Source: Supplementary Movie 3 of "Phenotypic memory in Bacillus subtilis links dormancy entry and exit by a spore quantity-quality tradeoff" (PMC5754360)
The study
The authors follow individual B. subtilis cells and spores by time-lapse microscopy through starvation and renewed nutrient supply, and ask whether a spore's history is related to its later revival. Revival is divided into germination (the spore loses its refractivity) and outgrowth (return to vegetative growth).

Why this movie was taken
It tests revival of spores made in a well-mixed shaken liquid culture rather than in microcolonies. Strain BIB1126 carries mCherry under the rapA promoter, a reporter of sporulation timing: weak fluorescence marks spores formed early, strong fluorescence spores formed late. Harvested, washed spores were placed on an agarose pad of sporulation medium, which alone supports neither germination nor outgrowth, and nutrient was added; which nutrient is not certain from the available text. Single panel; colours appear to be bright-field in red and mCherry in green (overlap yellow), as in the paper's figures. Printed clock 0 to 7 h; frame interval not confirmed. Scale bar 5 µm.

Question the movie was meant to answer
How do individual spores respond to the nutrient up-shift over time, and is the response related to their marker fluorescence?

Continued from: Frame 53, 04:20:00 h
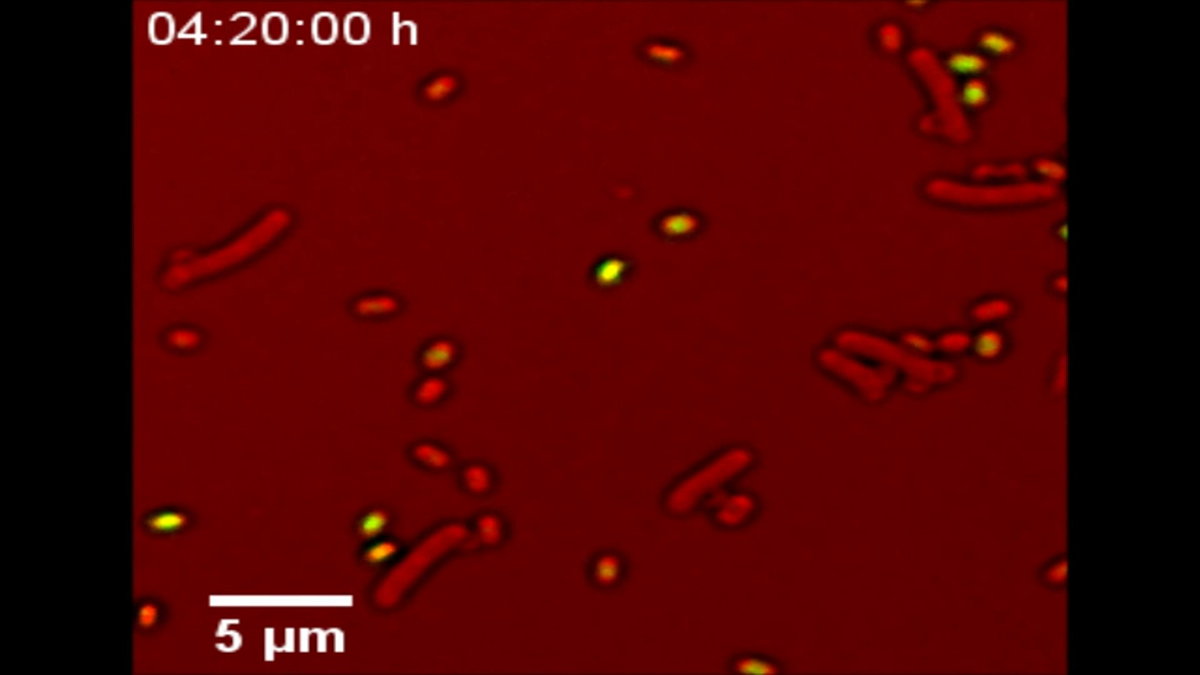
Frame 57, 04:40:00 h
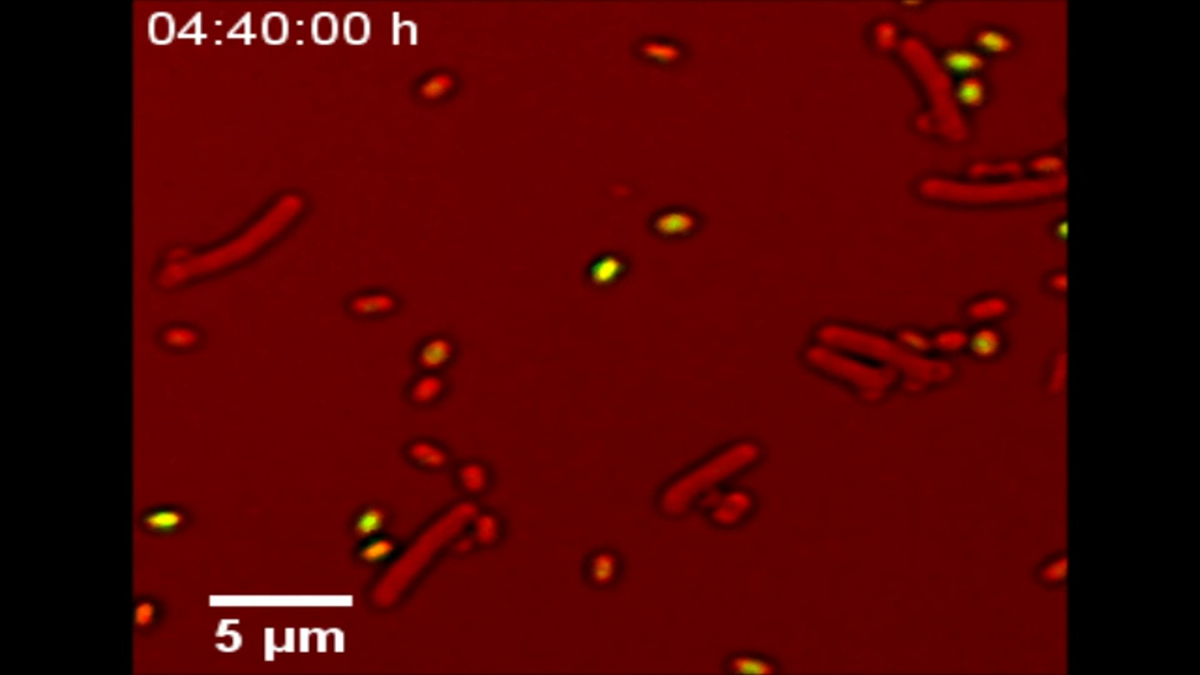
The hatched rods keep growing, and one more germinated spore is slowly joining them from inside its coat; no further spore clearly germinates or breaks out. The left-edge rod lengthens from about 5.1 to 5.7 µm and the rod beside the scale bar from about 4.1 to 4.9 µm, at almost constant width, so wall insertion along the cylinder continues at a pace that would double length in roughly 80 to 120 minutes. The lower rod of the right-hand cluster also extends, so the later-hatching cell is still growing too. The weakly labelled oval below the lower-central rod, unchanged at about 1.05 µm for more than three hours, now reaches nearly 1.3 µm, so it is probably stretching its coat as the earlier founders did.

The rod beside the scale bar changes angle as its tip slides past the neighbouring oval, probably because contact deflects the pole as growth pushes it forward. The nearby fragment now lies apart from that oval, which has not elongated. This favours a displaced coat remnant over an opening coat.

No constriction is visible. The swollen mCherry-rich spore remains rounded, and the strongest-labelled spores remain refractile with steady signal, so the contrast in outgrowth persists.

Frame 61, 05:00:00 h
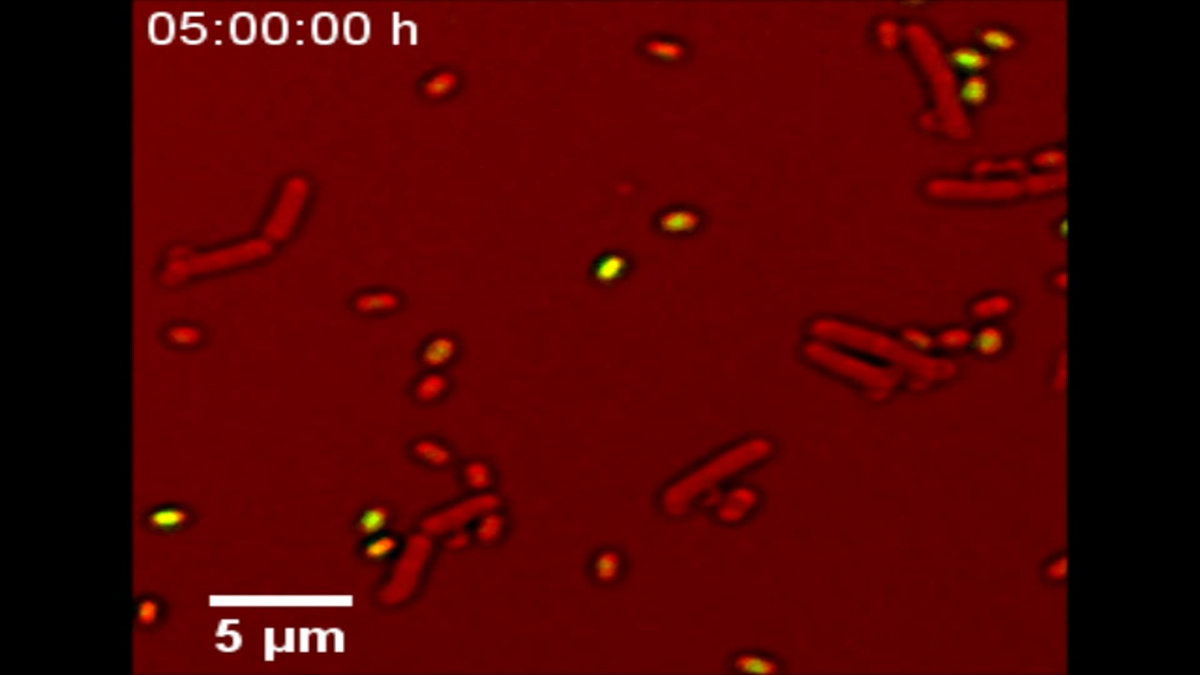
The first revived cells are dividing, so their return to vegetative growth is complete. The left-edge rod and the rod beside the scale bar each now bend sharply at a narrow gap between two daughters, and the lower upper-right rod has a clear new gap where it was unbroken 20 minutes ago. The rod beside the stacked spores is still continuous. In the rod beside the scale bar, the daughters are nearly equal (about 2.7 and 2.8 µm), as expected for midcell division. The left-edge pair is unequal, about 3.9 and 2.4 µm, only partly because the coat remnant overlaps one end.

In other B. subtilis work, FtsZ directs a septum across the rod with little outward constriction, then autolysins split it. Septa were therefore probably already forming in the unbroken rods, and the kinks probably arose as their walls parted and growing daughters pushed against each other.

The shorter rod right of the lower centre lengthens from about 3.9 to 4.3 µm without dividing, and the oval below it continues to stretch, to about 1.35 µm. The daughters carry little mCherry; the strongest-labelled spores remain refractile, and the swollen mCherry-rich spore stays rounded.

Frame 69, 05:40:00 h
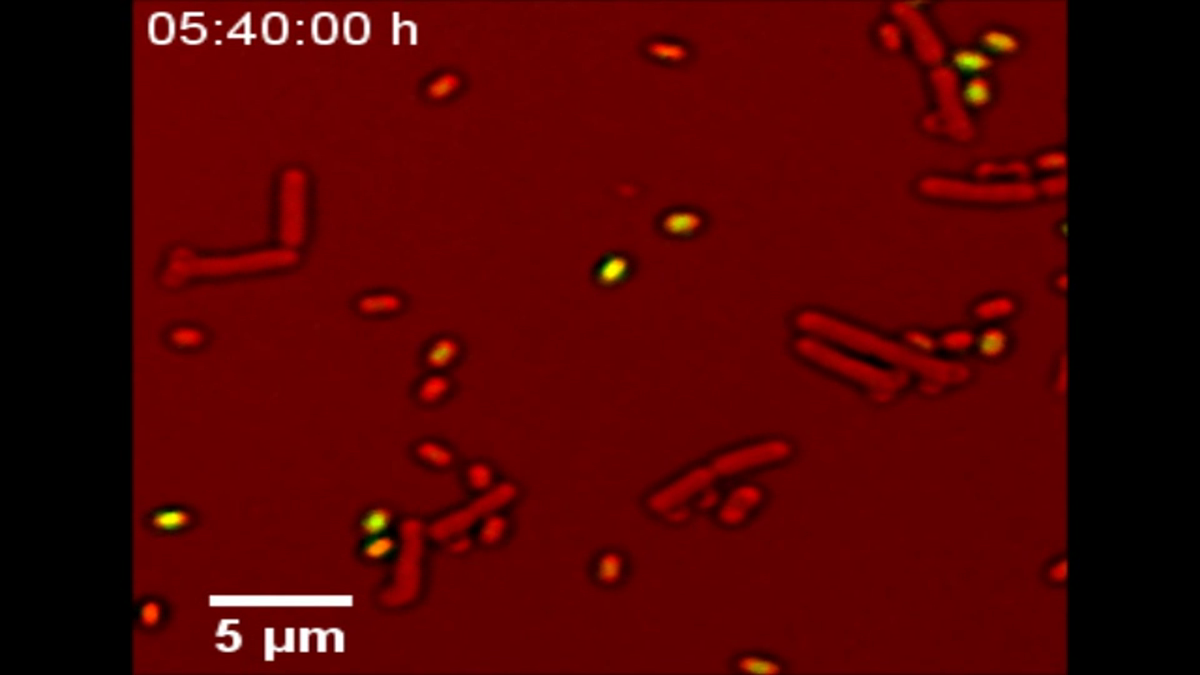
Division spreads through the outgrown cells while the first daughters keep growing and separating. By 05:40 the rod right of the lower centre, which lengthened from about 4.3 to 5.4 µm, kinks at a narrow gap near its middle, and the rod beside the stacked spores has split into two offset daughters. Both were unbroken at 05:20, so autolysins probably parted already completed septa. The left-edge sisters now meet almost at a right angle, and those beside the scale bar have swung further apart, probably as elongation pushes against a weakening junction.

Lengths rise by roughly 20–25% in 40 minutes in the left-edge and lower-central cells, implying doubling in about two hours or more. That is slower than at 04:20 and hints that nutrient is becoming limiting, though such short measurements are imprecise. The upper rod of the right-hand cluster reaches about 6 µm without a visible split, so division timing varies too.

No further spore clearly germinates or hatches, but the oval below the lower-central pair stretches to about 1.55 µm, half as long again as at the start, so its outgrowth is advancing within the coat. The strongest-labelled spores stay refractile, and the swollen mCherry-rich one remains rounded.

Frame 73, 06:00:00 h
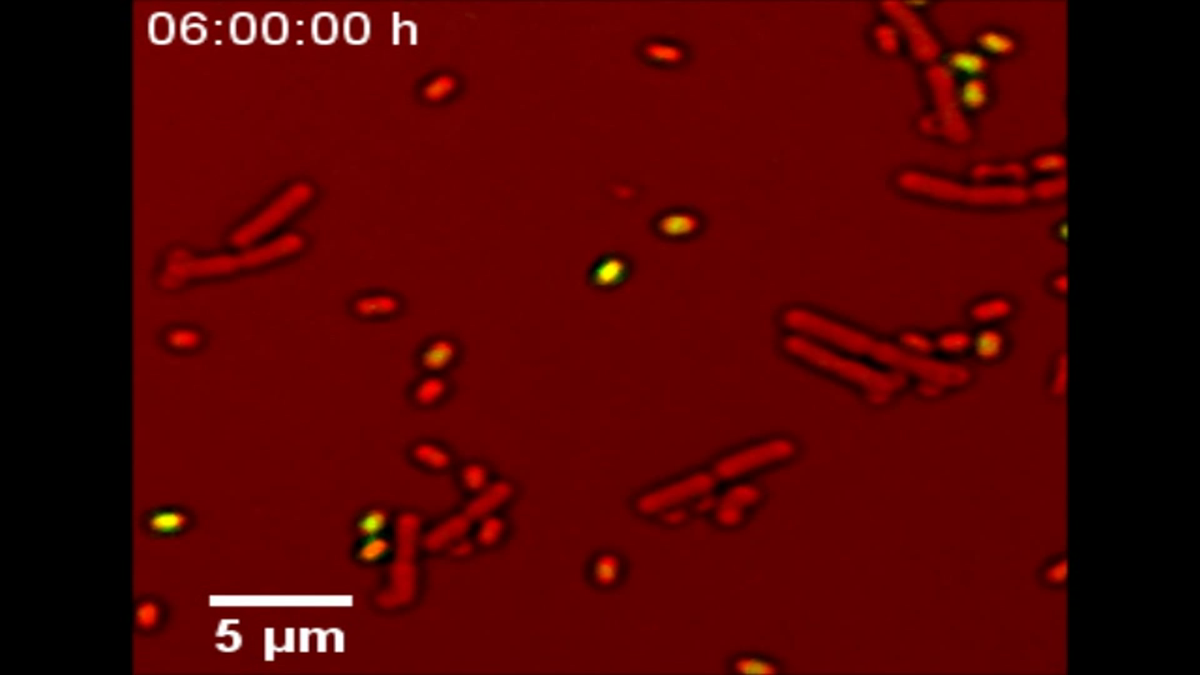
Divisions multiply and the first sisters come fully apart, so revived cells are now completing repeated vegetative cycles. At the left edge, the sister that stood at a right angle has slipped back to lie alongside the other, as if their junction finally gave way. The longer sister, true to its greater length at birth, has parted in two near its middle.

The upper rod beside the scale bar has also split, into two daughters of only about 1.5 µm, and the lower upper-right rod bends at a new notch. The long upper rod of the right-hand cluster gains only a faint kink, so its septum may be starting to part. Such short daughters suggest division is outpacing elongation, as expected when nutrient runs low. In keeping with that, faint mCherry now appears along the rods beside the stacked spores, which were almost unlabelled while growing fastest; the rapA promoter is probably becoming active in them, though bright spores lie close by.

The oval below the lower-central pair has bent, probably because its coat is about to open. The moderately labelled spore at the lower left edge has broadened and lost some mCherry, so it may be beginning to germinate after almost six hours. No mCherry-rich spore has outgrown, and the brightest remain refractile.

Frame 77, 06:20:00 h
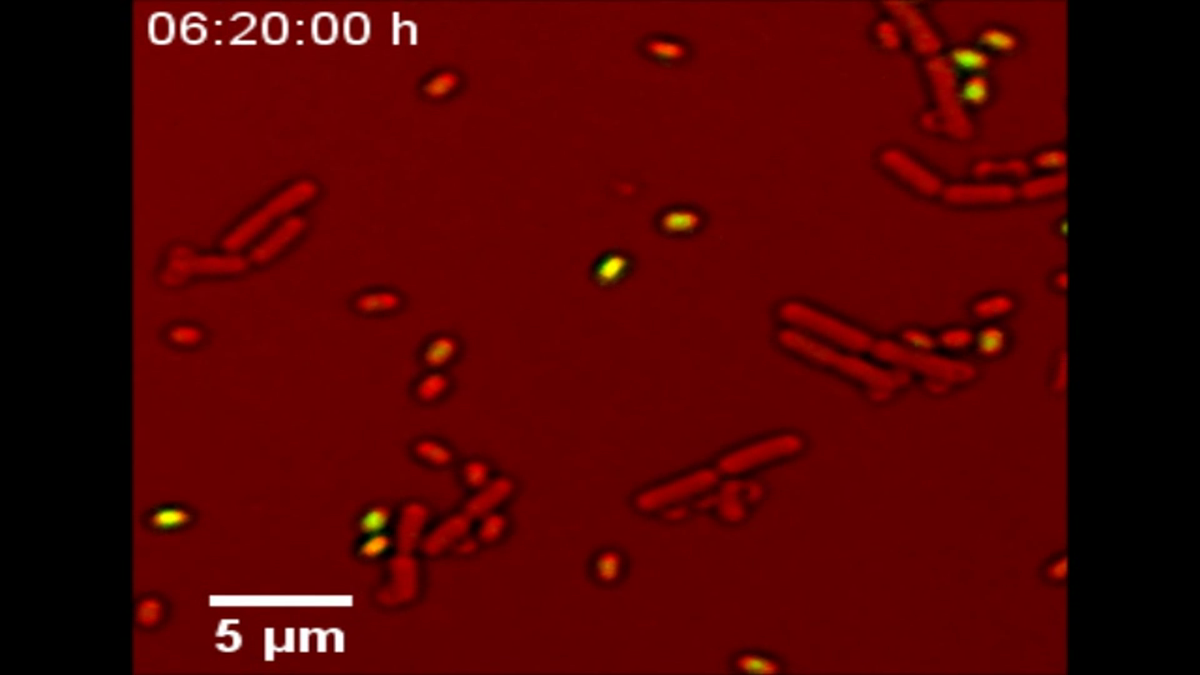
Divisions already under way now resolve into separate cells, while one spore hatches and another germinates hours after their peers. The oval below the lower-central pair, which had stretched inside its coat since about 04:00, is now a dull, curved body with a fragment at its side. Earlier founders dimmed and shed fragments in the same way as they broke out, so this weakly labelled spore has very probably hatched. Early formation therefore does not ensure prompt outgrowth. The moderately labelled spore at the lower left edge has lost its bright core and heavy rim and swollen, as expected for cortex lysis and core hydration after about six hours' wait.

The long upper rod of the right-hand cluster parts near its middle into two daughters of roughly 3.4 µm, and the lower sister beside the scale bar splits into cells of only about 1.6 µm. Cell size at division therefore varies about twofold on one pad, so nutrient decline alone does not readily explain the short daughters. The left-edge and lower upper-right pairs swing apart as autolysins probably free the last shared wall, and the undivided left-edge sister still lengthens by about 15%.

Faint mCherry persists beside the stacked spores and now shows in the lower rod of the right-hand cluster too. Rods elsewhere at the same focus stay unlabelled, so new reporter synthesis is likelier than a change in bright-field. The swollen mCherry-rich spore stays rounded, and the strongest-labelled spores remain refractile.

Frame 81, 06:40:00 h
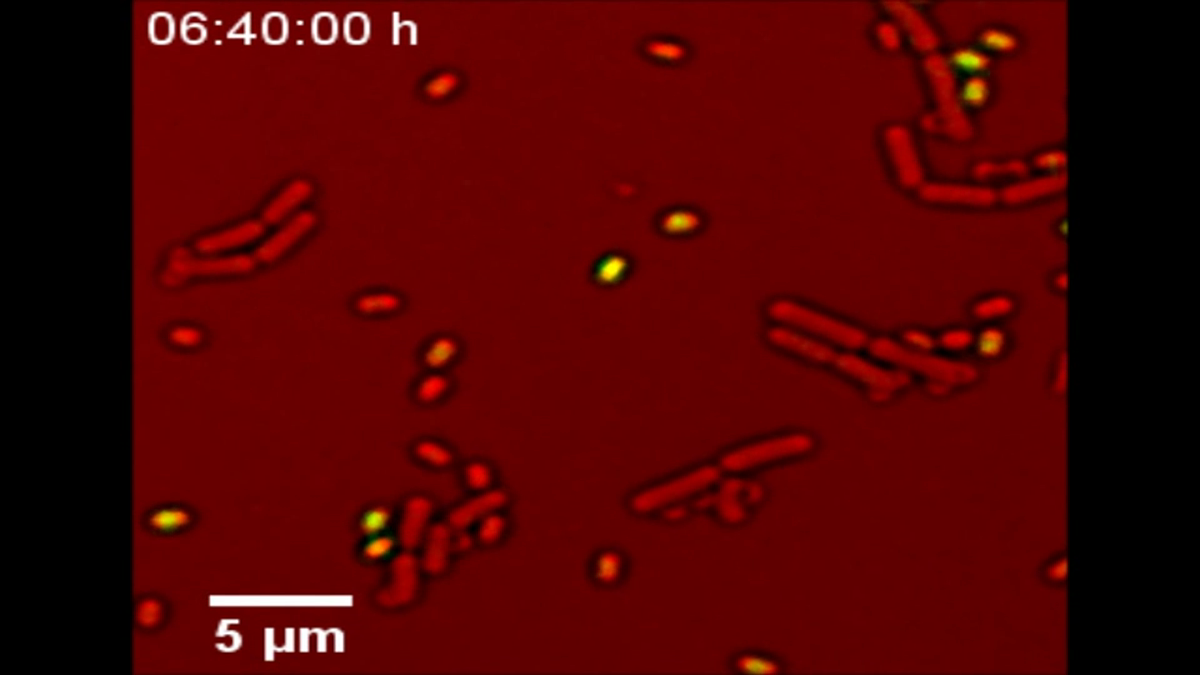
A second round of division finishes in the left-edge lineage: its last undivided sister parts into daughters of about 2.2 and 1.8 µm, so one spore has now given rise to four cells. In the right-hand cluster, the lower rod divides for the first time into near-equal daughters of about 2.2 µm, well after the cluster's upper rod, and its faint mCherry lies along both. Older junctions bend: the terminal lower upper-right cell and one short daughter beside the scale bar swing sharply against their sisters, probably as autolysins weaken the shared wall and growth pushes on it.

The strongly labelled left-edge spore has lost much of its core brightness, looks broader and has dropped about a sixth of its mCherry signal, while the one near the centre stays brilliant. It is probably germinating after more than six hours, with cortex lysis and hydration also diluting its mCherry. A local tilt or focus change could contribute, but it would not by itself broaden the body. Late-formed spores can thus still germinate, only after a long wait. No mCherry-rich spore elongates.

The late-hatching cell below the lower-central pair has not yet straightened or lengthened.

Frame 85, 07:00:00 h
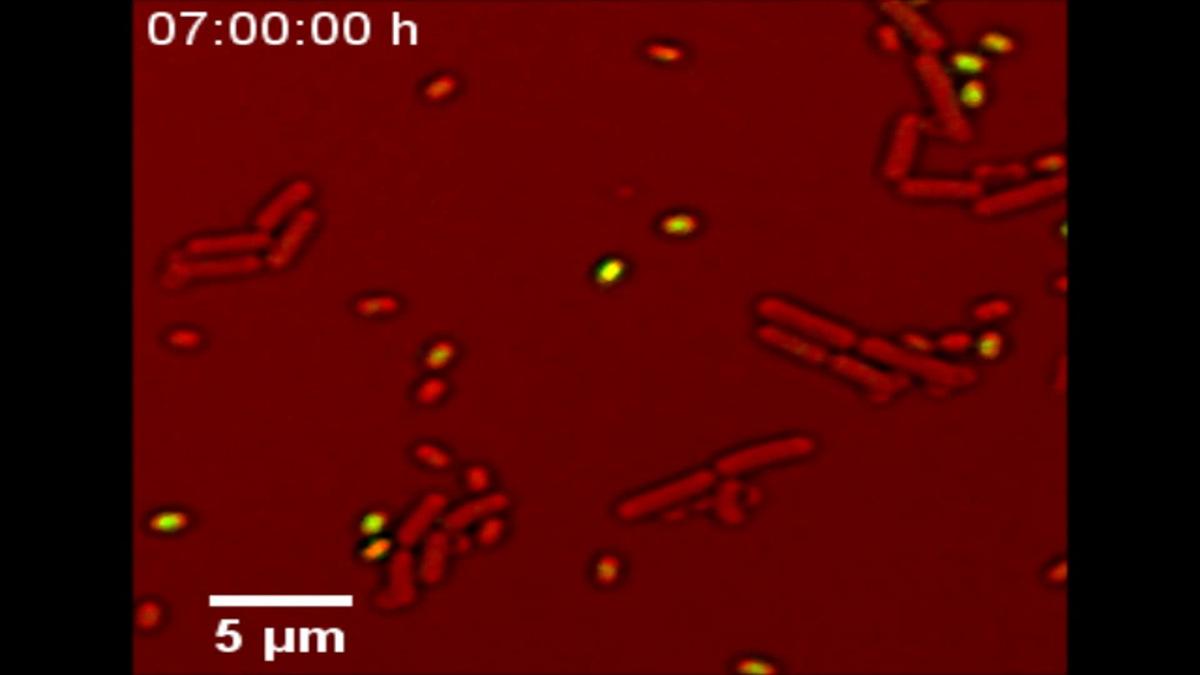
The revived cells keep growing, though more slowly, while older sister junctions give way; no new division or hatching is clear. In the lower upper-right chain, the right-hand cell has slipped beside its sister's end and the terminal cell has swung to the opposite angle. Autolysins have probably cut the last shared wall, releasing stress built up by elongation. One left-edge cell lengthens from about 2.4 to 2.8 µm, but that lineage's summed length gains only about 5% in this step and has grown since 05:00 at a pace that would take over two and a half hours to double, against about 75 minutes just after hatching. Faint mCherry is now clearest yet in the rods beside the stacked spores, in both lower rods of the right-hand cluster and in a left-edge daughter. The same strain's outgrown rods also brighten in the paper's microcolony movie. Slower growth with renewed rapA promoter activity fits a declining nutrient supply, though neither measures nutrient directly.

The strongly labelled left-edge spore loses still more core brightness, completing its probable germination. The one near the centre and the mCherry-rich lower spore of the pair by the scale bar stay refractile, so they are probably dormant.

After seven hours, seven spores have founded dividing lineages and an eighth has hatched, all weakly labelled. This fits early-formed spores reviving better, as found for spores carrying this reporter in related work (PMC7784978), but most spores here carry little mCherry and many germinated without outgrowing, so this field alone remains suggestive.

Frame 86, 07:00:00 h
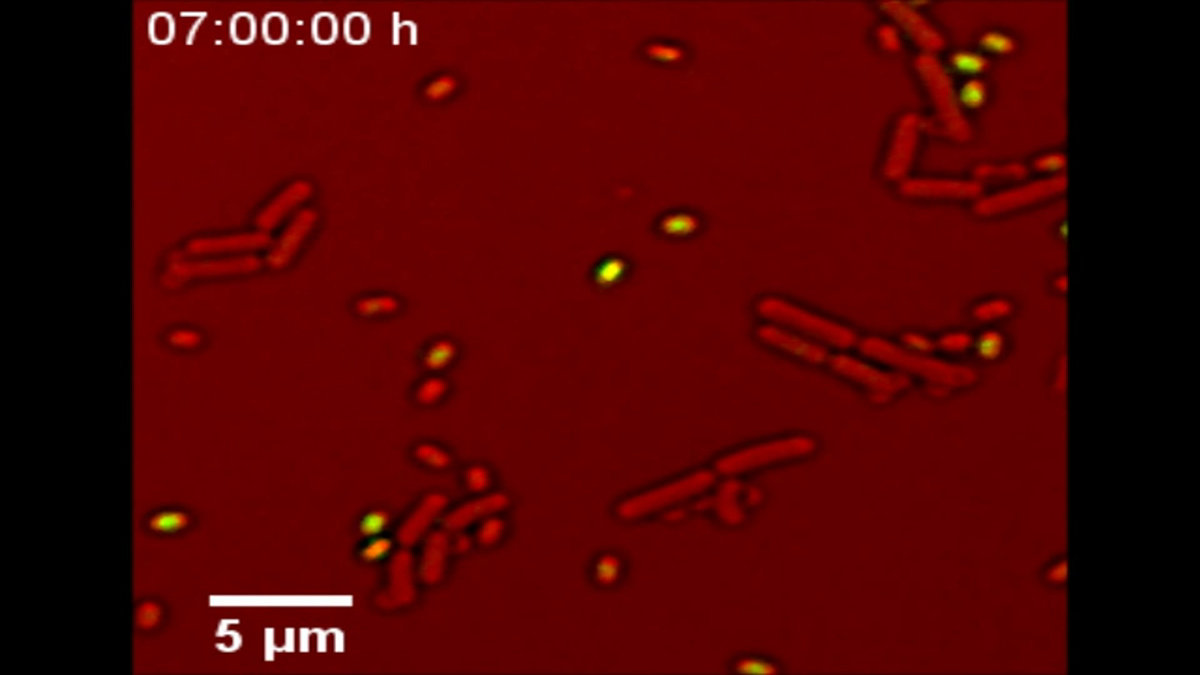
The cells and spores have not visibly changed: the printed clock still reads 07:00, and every rod, coat remnant and spore keeps its shape, position and mCherry level. This is the last time point held on screen, so the stillness says nothing about growth stopping or about the spores that have not revived.

The end state still separates two barriers. The brilliant, mCherry-rich spore near the centre and the mCherry-rich lower spore of the pair by the scale bar have not passed the first, germination, and their cores are probably still dry. Many dull ovals, mostly weakly labelled, have passed it but not the second, outgrowth, and whether they are slow, short of something they need or no longer viable cannot be told from this movie. The curved cell below the lower-central rods has left its coat but has not yet become a growing rod, so whether it founds a lineage is open.

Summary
B. subtilis* spores revive through two separable steps. Germination rehydrates the core as the cortex is degraded. In outgrowth, renewed synthesis, wall growth and turgor open the coat and yield a dividing rod. Of about 35 spores, roughly two-thirds were dull at clock zero and had probably already germinated. Seven others lost refractility singly between 00:20 and 01:40, and three labelled spores followed at 03:20, about 06:20 and about 06:40, although neighbours shared the same pad. At least five weakly labelled cells, flat in length at first, began stretching between about 01:20 and 02:00, and several broke from their coats at 02:40–03:00. Seven became rods elongating at nearly constant width, some still held by a coat remnant; an eighth spore stretched from 04:00 and hatched at 06:20. First divisions appeared at 05:00, and one spore had produced four cells by 06:40. Left-edge growth slowed from a doubling time of about 75–80 minutes after hatching to over two and a half hours after 05:00, while faint mCherry reappeared in some rods. Many germinated spores remained ovals throughout, and two mCherry-rich spores stayed refractile.

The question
The movie answers this partly. Spores respond individually: waiting times vary at both steps. All seven founders and the late hatcher carried little mCherry, indicating early formation, while none of roughly a dozen clearly labelled spores outgrew (04:20, 06:20, 07:00). This suggests that early-formed spores revive better, as related work with this reporter found (PMC7784978). Germination shows a weaker hint of the same. Among spores refractile at the start, all five weakly labelled ones germinated by 01:40, but only two of about eight labelled ones clearly did; others took three to six hours or never germinated (compare 00:20, 01:40, 03:20 and 07:00). Weak labelling is insufficient for outgrowth, since most weakly labelled spores never became rods. Germination itself lowers a spore's mCherry by roughly a third, so spores already dull at the start may look earlier than they were. With few founders, one field cannot establish the relation.

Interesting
First, all founders, including the late hatcher, were already dull at 00:00, whereas none of the spores seen germinating during the movie outgrew. A head start alone is a weak explanation: in another study on minimal medium, cells needed about 254 minutes from germination to first division (PMC3607599), and spores that germinated by 01:40 had longer than that here without even lengthening. They may lack something outgrowth needs, or this nutrient may support it poorly. I am fairly confident of the pattern, not the cause. Imaging from before nutrient addition, then adding rich medium and a viability dye, would help.

Second, rods divided into daughters ranging from about 1.5 to 3.4 µm. Outgrowing cells may not yet coordinate division with growth, or visible splitting may lag septation differently. I am confident of the spread, but not of the cause. FtsZ-GFP with a membrane dye would separate these.

Third, mCherry rises again in some rods, beside the stacked spores by 06:00, in the right-hand cluster by 06:20 and in a left-edge daughter at 07:00, while the lower-central rods stay dark. Outgrown rods of the same strain also brighten in the paper's microcolony movie. The rapA promoter is therefore probably active again as growth slows, perhaps because nutrient runs down. I am fairly confident of the rise, less so of its cause. Re-feeding the pad, with a promoterless control, would test it.

